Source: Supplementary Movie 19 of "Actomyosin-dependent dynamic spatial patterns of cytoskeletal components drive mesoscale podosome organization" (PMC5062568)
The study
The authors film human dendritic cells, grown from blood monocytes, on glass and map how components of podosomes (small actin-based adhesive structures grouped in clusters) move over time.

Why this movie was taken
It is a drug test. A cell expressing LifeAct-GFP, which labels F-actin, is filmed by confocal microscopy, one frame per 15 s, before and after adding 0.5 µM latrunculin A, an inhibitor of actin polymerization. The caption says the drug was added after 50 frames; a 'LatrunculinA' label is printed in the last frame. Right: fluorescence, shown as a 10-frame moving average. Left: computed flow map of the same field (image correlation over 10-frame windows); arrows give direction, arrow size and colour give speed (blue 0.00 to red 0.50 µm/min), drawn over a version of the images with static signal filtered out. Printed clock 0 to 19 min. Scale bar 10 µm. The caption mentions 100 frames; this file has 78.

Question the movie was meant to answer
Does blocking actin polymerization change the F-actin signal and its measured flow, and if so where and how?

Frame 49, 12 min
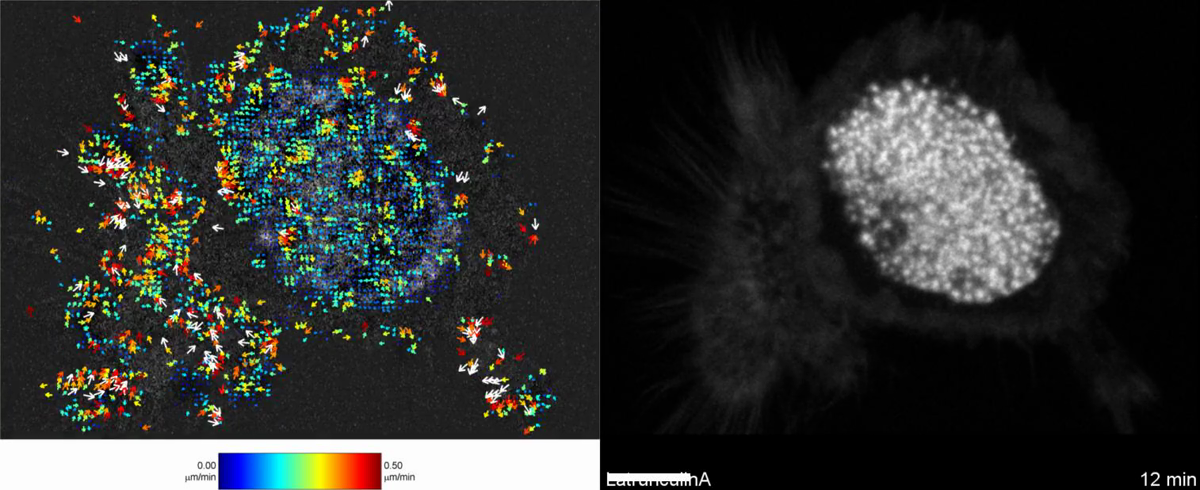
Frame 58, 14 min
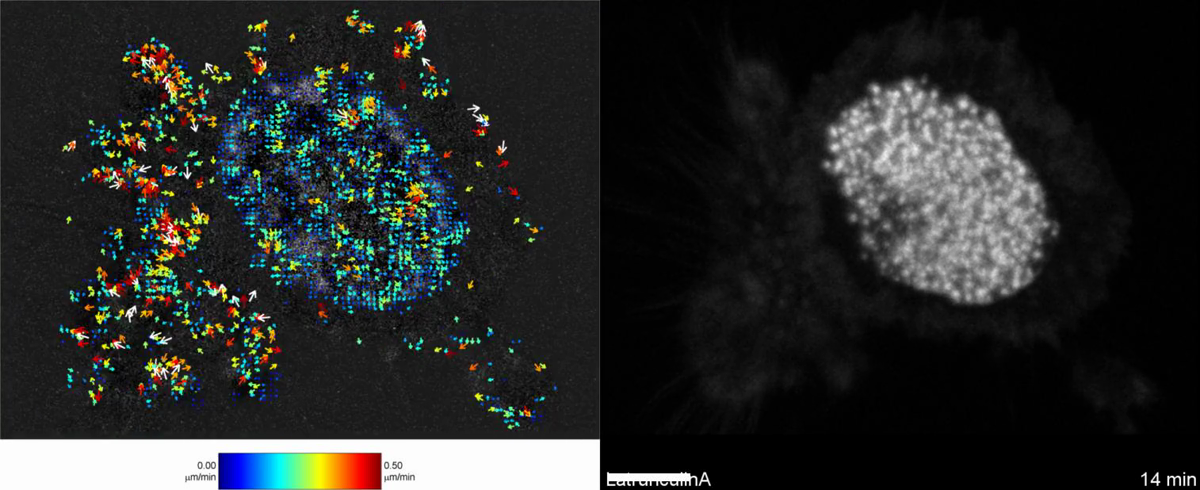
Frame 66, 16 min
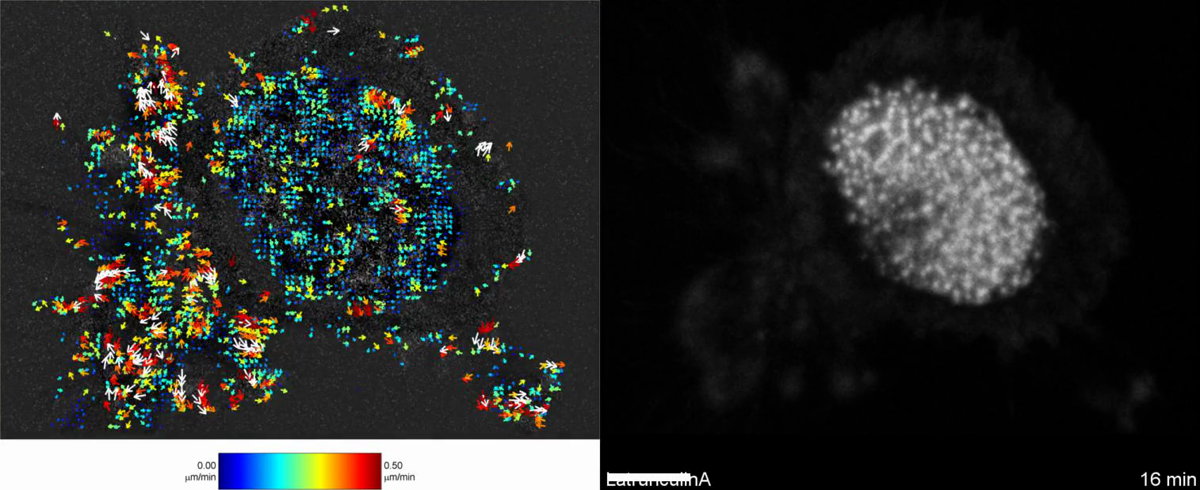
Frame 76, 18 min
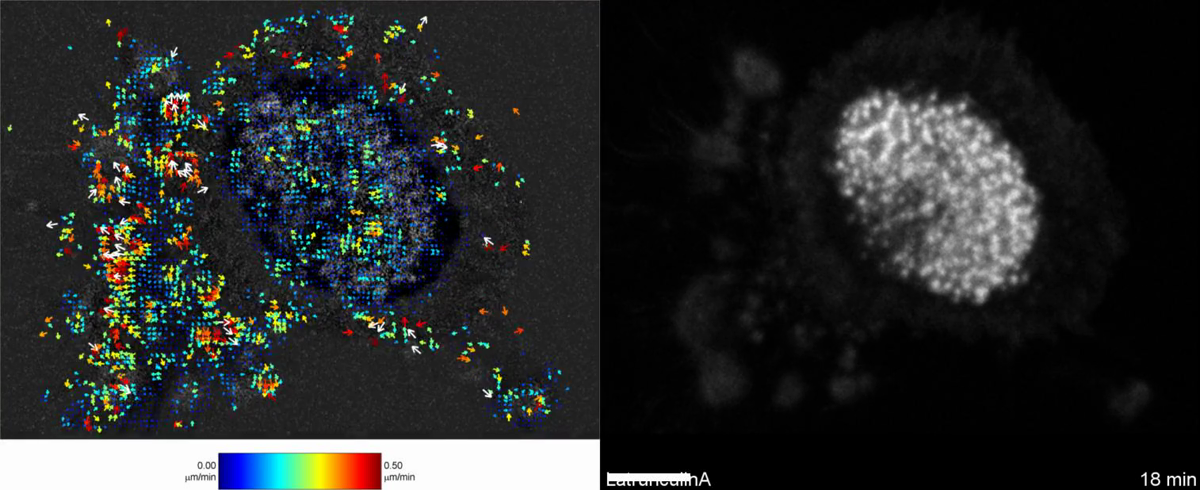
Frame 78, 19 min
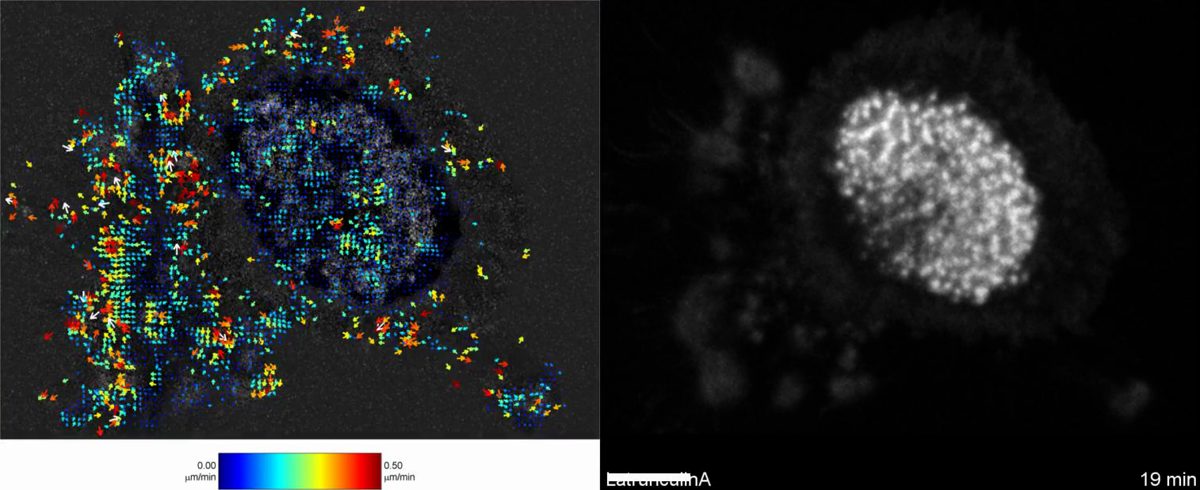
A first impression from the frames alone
Podosomes in one cluster meet opposite fates: cores join into bright chains at one pole and fade at the neighbouring flank. Seen: from about 14 min neighbouring cores at the upper fringe-facing pole join into chains, which are crisp and bright at 18-19 min, while cores on the lower fringe-facing flank dim and the gap there enlarges. All share one bath and one cytoplasm. Inference: sensitivity to monomer loss may depend on local state, such as core age, capping or bundling proteins, myosin linkage or monomer supply. The chains could form by residual actomyosin pulling cores together, or by loss of smaller cores between larger ones. Coalescence without renewed polymerization would be of mechanical interest. A tilt of focus could mimic part of the contrast between the two regions.

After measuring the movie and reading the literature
Drug-treated adhesion cores line up in chains
In one cell given an actin-blocking drug, the bright actin spots of its adhesive cluster persist longer and join into chains in several places without the trackable spots moving closer, while one edge fades more than the rest for a reason the movie cannot show.

Podosomes are small actin cores set in a carpet of finer filaments. The first reader saw, after latrunculin A, cores at one pole joining into chains while those on the nearby flank faded, and suggested local differences in sensitivity.

What the movie cannot show comes first. It has one treated cell, 10-frame averaging, no z-stack and no myosin or zyxin label. Cause is therefore untested. Two of my own tests also went against tidy stories. The contrast between chains and the gaps beside them grows after the drug, but the same selection gives a similar rise before it (1.29 to 1.84), and sites brightest just after addition lose 35%. And earlier thinning does not predict later loss across 29 tiles.

What is seen: in 1 of 1 latrunculin cell, chains appear by frames 50-58, and the longest pole segment grows from 3.6 to 11.5 µm. Coarsening occurs in 3 of 5 regions, so it is not a fate of the pole alone. Segment length is a noisy measure: the bottom region reached 10.9 µm early and lost it, and whole-cluster peaks per component did not rise. Cores also join into bars in 1 of 1 cytochalasin D cell, but grouped cores occur in blebbistatin and untreated cells too.

Pulling is not supported. In windows of 112, 128 and 115 neighbour pairs, mean distance did not shrink (+0.53, +0.06, -0.03 px). Cores that fuse leave this test, so merging below resolution remains possible. After the drug the pattern does turn over more slowly: core tracks last 29.5 frames against 10. I favour, at about even odds, a slowed pattern in which net loss leaves some cores and links standing.

The flank fades more, 40% against 21-29% in four other regions by frame 69, yet keeps 21-22 detected cores. It was already losing its share of signal before the drug. 'Opposite fates' is too strong. Late brightness also rises outside the cluster, so focus, gain or display contributes to the final look.

Supplementary Fig. 7a pictures this cell with chains but the paper analyses only flow. The nearest paper, PMC6113363, shows in fixed dendritic cells that cytochalasin clears actin between cores but spares cores and their linking bundles. What remains new is a live time course in one cell and one unexplained edge. Unaveraged z-stacks of several cells with zyxin and myosin IIA labels would decide it.

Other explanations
1. Myosin pulls cores together (about 10%). FOR: small inward strain right and centre (about -3%); early chain-mask rise 166 to 174. AGAINST: no shortening in 112, 128 and 115 neighbour pairs; CytoD 0.00±0.07 px in 288 and 252 pairs; cores also grouped in 1 of 1 blebbistatin cell.
2. Passive sub-micron merging (about 25%). FOR: CytoD bars; grouped cores in CytoD SIM (Fig. 7a); detected pole cores fall 34 to 24. AGAINST: no approach before tracks end, but this test is blind to cores that fuse or are below resolution.
3. Focus, tilt or gain (about 10% as main cause; likely part of late brightness). FOR: brightening outside the cluster after f69. AGAINST: chains already form by f50-58. Tilt as part of the flank difference is not excluded.
4. Averaging. A slower pattern looks crisper in a 10-frame mean; contributes, size untested.
5. Local core age, capping, bundling or monomer supply: untested. Start brightness, the only proxy here, does not predict loss.

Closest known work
Nearest: PMC6113363 (opened). Same: DC podosomes after a polymerization inhibitor lose actin between cores, keep cores, and keep bundles joining close neighbours (26 connections in 4 cells on flat surfaces). Differs: fixed cells, CytoD, SEM. Left as new here: a live time course in 1 LatA cell, multi-core chains, and one faster-fading edge.
PMC5062568 (source, opened): pictures the chains, does not describe them in passages read.
PMC5708734 (opened): LatA in HeLa gives large actin clusters from 600-750 s, growing and becoming fewer; not in NRK. Different structure.
PMC6858452 (opened): more podosome clustering on soft substrates with shorter ventral filaments; no drug match.
PMC10202956 (opened): CytoD damps core oscillations.

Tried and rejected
Chain/hole ratio as proof of gap clearing: rejected, the pre-drug null also rises. Rising correlation toward a late frame: also occurs before the drug (0.17 to 0.85); only its slower decay at matched separation is used, and CytoD correlations lack a matched null, so they are not used as proof. Pre-drug thinning as a general predictor: rejected over 29 tiles. Long-track pair distances: only 1-4 pairs per region, replaced by short windows. Whole-cluster component statistics: do not separate drug from untreated (untreated 2.5-2.7 peaks per component, LatA 1.6-1.9). Intensities across the cut at 41/42 were not compared. Drift is at most 0.7 px.

